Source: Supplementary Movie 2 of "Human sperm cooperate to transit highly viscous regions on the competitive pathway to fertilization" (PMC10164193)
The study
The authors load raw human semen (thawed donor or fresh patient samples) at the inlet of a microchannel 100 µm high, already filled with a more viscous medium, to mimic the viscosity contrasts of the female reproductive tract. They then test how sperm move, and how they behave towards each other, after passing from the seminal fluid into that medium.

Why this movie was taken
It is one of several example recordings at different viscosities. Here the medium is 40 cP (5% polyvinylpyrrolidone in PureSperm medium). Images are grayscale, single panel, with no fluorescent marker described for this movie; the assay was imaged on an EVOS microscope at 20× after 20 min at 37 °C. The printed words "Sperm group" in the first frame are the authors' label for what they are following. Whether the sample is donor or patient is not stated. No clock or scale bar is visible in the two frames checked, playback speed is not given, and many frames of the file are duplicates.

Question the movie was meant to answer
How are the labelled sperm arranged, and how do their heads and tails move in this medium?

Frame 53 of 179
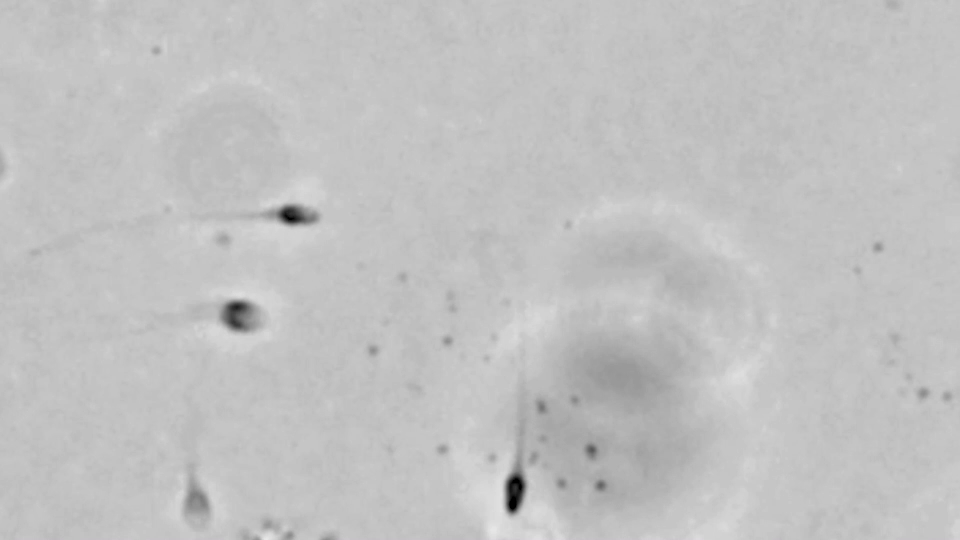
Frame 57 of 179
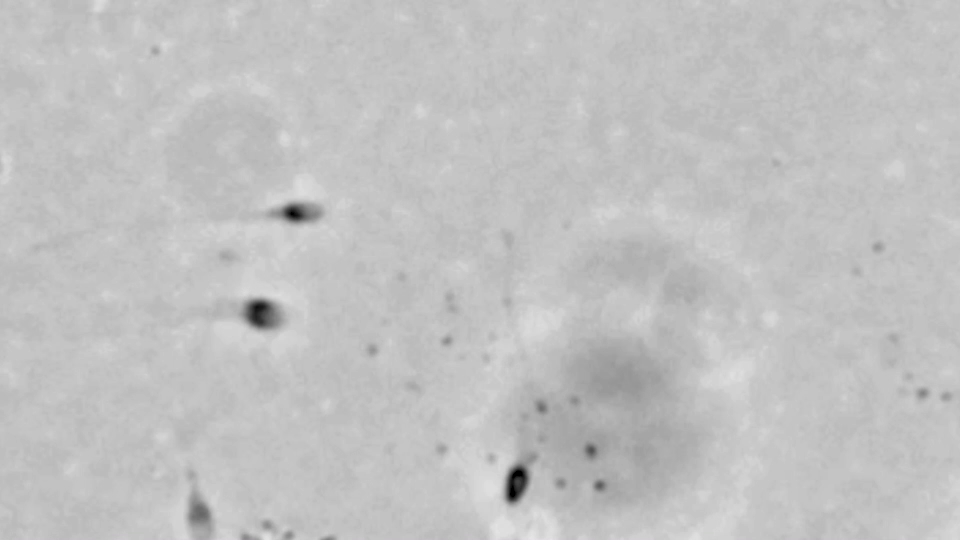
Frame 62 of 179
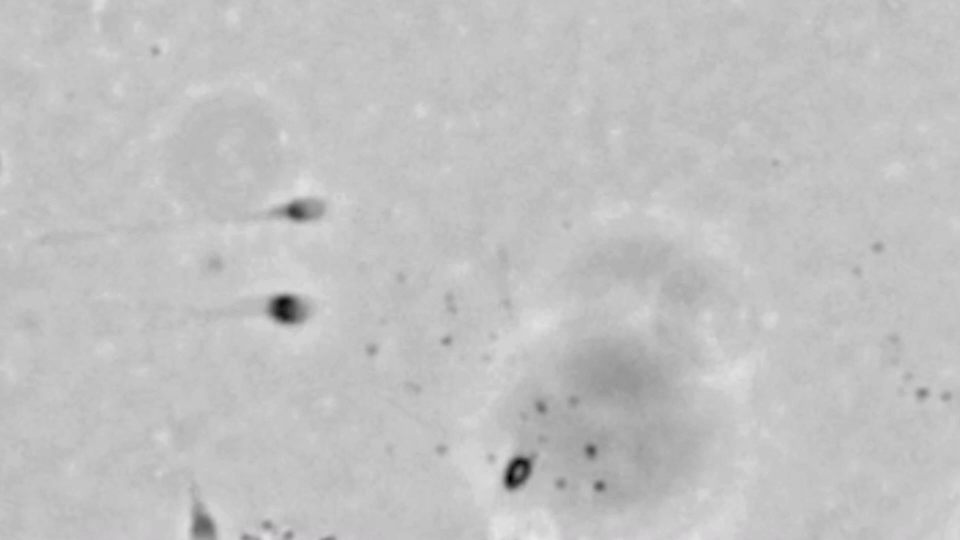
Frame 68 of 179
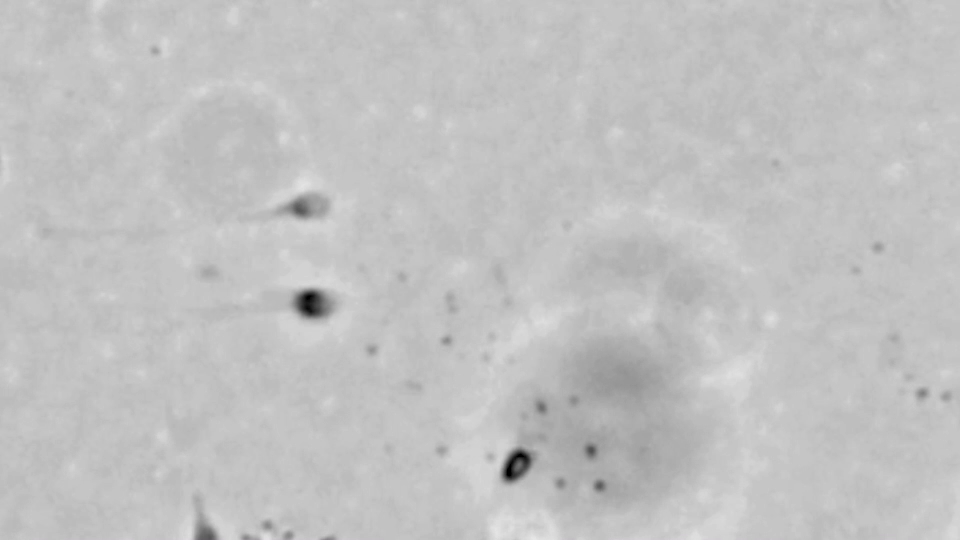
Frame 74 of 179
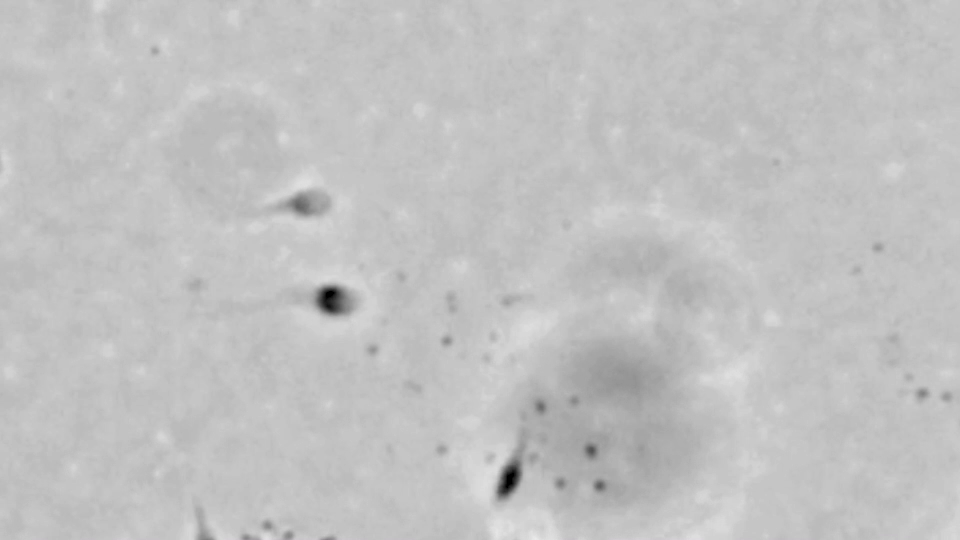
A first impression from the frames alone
A second lone sperm swims about twice as fast as the labelled single sperm, so the group's advantage depends on the comparator. Seen: the lower-left head advances roughly half a head length between frames 53 and 62, while the labelled single head gains roughly a seventh and the group about one. A dot joined to this cell by a visible flagellar line (frame 82) moves toward the edge by nearly three head lengths between frames 53 and 98. That is about twice the single's pace and 50-65% of the group's. A similar dark dot at frames 143-163 lies about where that motion would carry the tip, so the tip probably stays in view for about 90 frames after the head leaves, longer than the summary says. Inference: the labelled single sperm is a slow cell, and the roughly fourfold group lead would shrink to about twofold or less against this one. This weakens the movie as evidence for pooled thrust.

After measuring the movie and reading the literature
One unlabelled lone sperm beats the labelled one
In this movie one unlabelled lone sperm swims about twice as fast as the lone sperm the authors labelled, so the swimming pair's roughly fourfold lead shrinks to about 1.8-fold, a spread between lone cells that the paper's own speed plot already shows.

Two tests the wider claim needs could not be run: many fields at 40 cP (only one movie exists) and calibrated speeds (no scale bar or clock). What follows concerns a few cells.

The question was whether the labelled pair truly outswims lone sperm fourfold, or whether the labelled lone sperm is slow. The movie is frozen until frame 52, then gives about 48 distinct images among duplicates. Two debris spots stay still, so ratios within the field are safe. The unlabelled lower-left sperm advances at 2.2-2.5 px per file frame by its head and tail-base edges before leaving. The dot behind it is its tail tip: a line joins them in frames 79-84, and their separation stays near 240 px. The dot runs to frame 179 at 2.26 px/frame, so the late dot is the same object. The labelled single makes 1.05 and the group 4.03. The first reader's numbers hold: the group's lead is 3.8-fold against the labelled single and 1.8-fold against this cell.

That is 1 of 2 unlabelled lone cells. The other mostly turns in place, so the labelled single is not the slowest in view. Compared with Fig. 1d, where singles run from about 1.7 to 11.5 µm/s and groups from 3.4 to 17, the labelled single is below the single mean if this group lies in the plotted range. That is inference; its visible rolling or tilt may also contribute, untested.

Elsewhere the evidence is mixed. In Movie 4 one unlabelled lone sperm moves 1.11 against 0.18 for the labelled single and 1.26 for the group. In Movie 3 the labelled single is quick, only 1.3 times slower than its group, and the other lone cell leaves after 10 frames. In Movie 6, two of five lone tracks exceed the group and three do not. So slow labelled cells appear in two of three labelled movies, which is not a rule.

None of this undermines the paper. Its claim rests on 17-69 groups and 71-350 singles per viscosity, with scatter plotted; it proposes lower drag and lateral motion and better propulsion. At 65 cP, Fig. 4c shows only +10% for related groups and -11% for mixed ones. Even the faster lone cell here trails the pair, by more than the published average gap. Wide variation among lone sperm is ordinary and already in Fig. 1d. What is left is a small caution: the leads seen in Movies 2 and 4 depend on which lone sperm is labelled. Group versus lone speed has been compared in bull and mouse sperm too.

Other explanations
(a) Late dot is drifting debris: about 4%. For: weak contrast near frames 105 and 116-122. Against: continuous downward track, two debris spots static, early and late rates agree. Even if true, head/neck and the earlier tip still give at least 2 times the single.
(b) Depth, tilt, rolling or partial sticking makes the labelled single slow in the image plane: about 30% as a contributor; not tested. For: its outline and brightness change repeatedly, and short-window speed varies 0.7-1.7. Against: it advances over all 127 frames. It would explain the difference, not remove it.
(c) Lower-left cell is an unnoticed pair: about 5%. One head outline and one tail are seen, but the cell is defocused and leaves early.
(d) Flow or drift: about 1%; static debris.
(e) Lower-left cell in the faster surface 'slither' mode (human about 50% faster): about 15% as a contributor; depth not measured.

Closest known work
Nearest: PMC10164193 (opened, the source): same experiment; Fig. 1d plots the spread of singles and groups. Left over: only the within-field ratios for Movies 2 and 4, a detail about illustrative clips rather than new biology.
PMC9591104 (opened in passages): bull sperm bundles; pairs slower than singles in plain medium, faster in 0.2-0.6% methylcellulose, by population comparison; different species, no choice of comparator within one field.
PMC4123693 (opened in passages): Peromyscus groups gain straight-line velocity by straighter paths, not higher speed; different species and mechanism.
PMC4667638 (opened in passages): human sperm in viscous media split into bulk and faster slither swimmers; one source of lone-cell variation.
PMC5466690 (search abstract only): bovine collective swimming in viscoelastic fluid.

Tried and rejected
Viewer crops saturated to white; replaced by background-subtracted panels. First panel script failed on an index error. Movie 3 tracking crashed on the top cell; its darkest point was followed over 10 frames instead. Movie 3's lower unlabelled object was dropped because it looks two-headed. Absolute speeds not attempted; a ratio argument against Fig. 1d was used. The third lone cell in Movie 2 was judged by eye only. Movie 6 lone tracks were not all in matched windows.

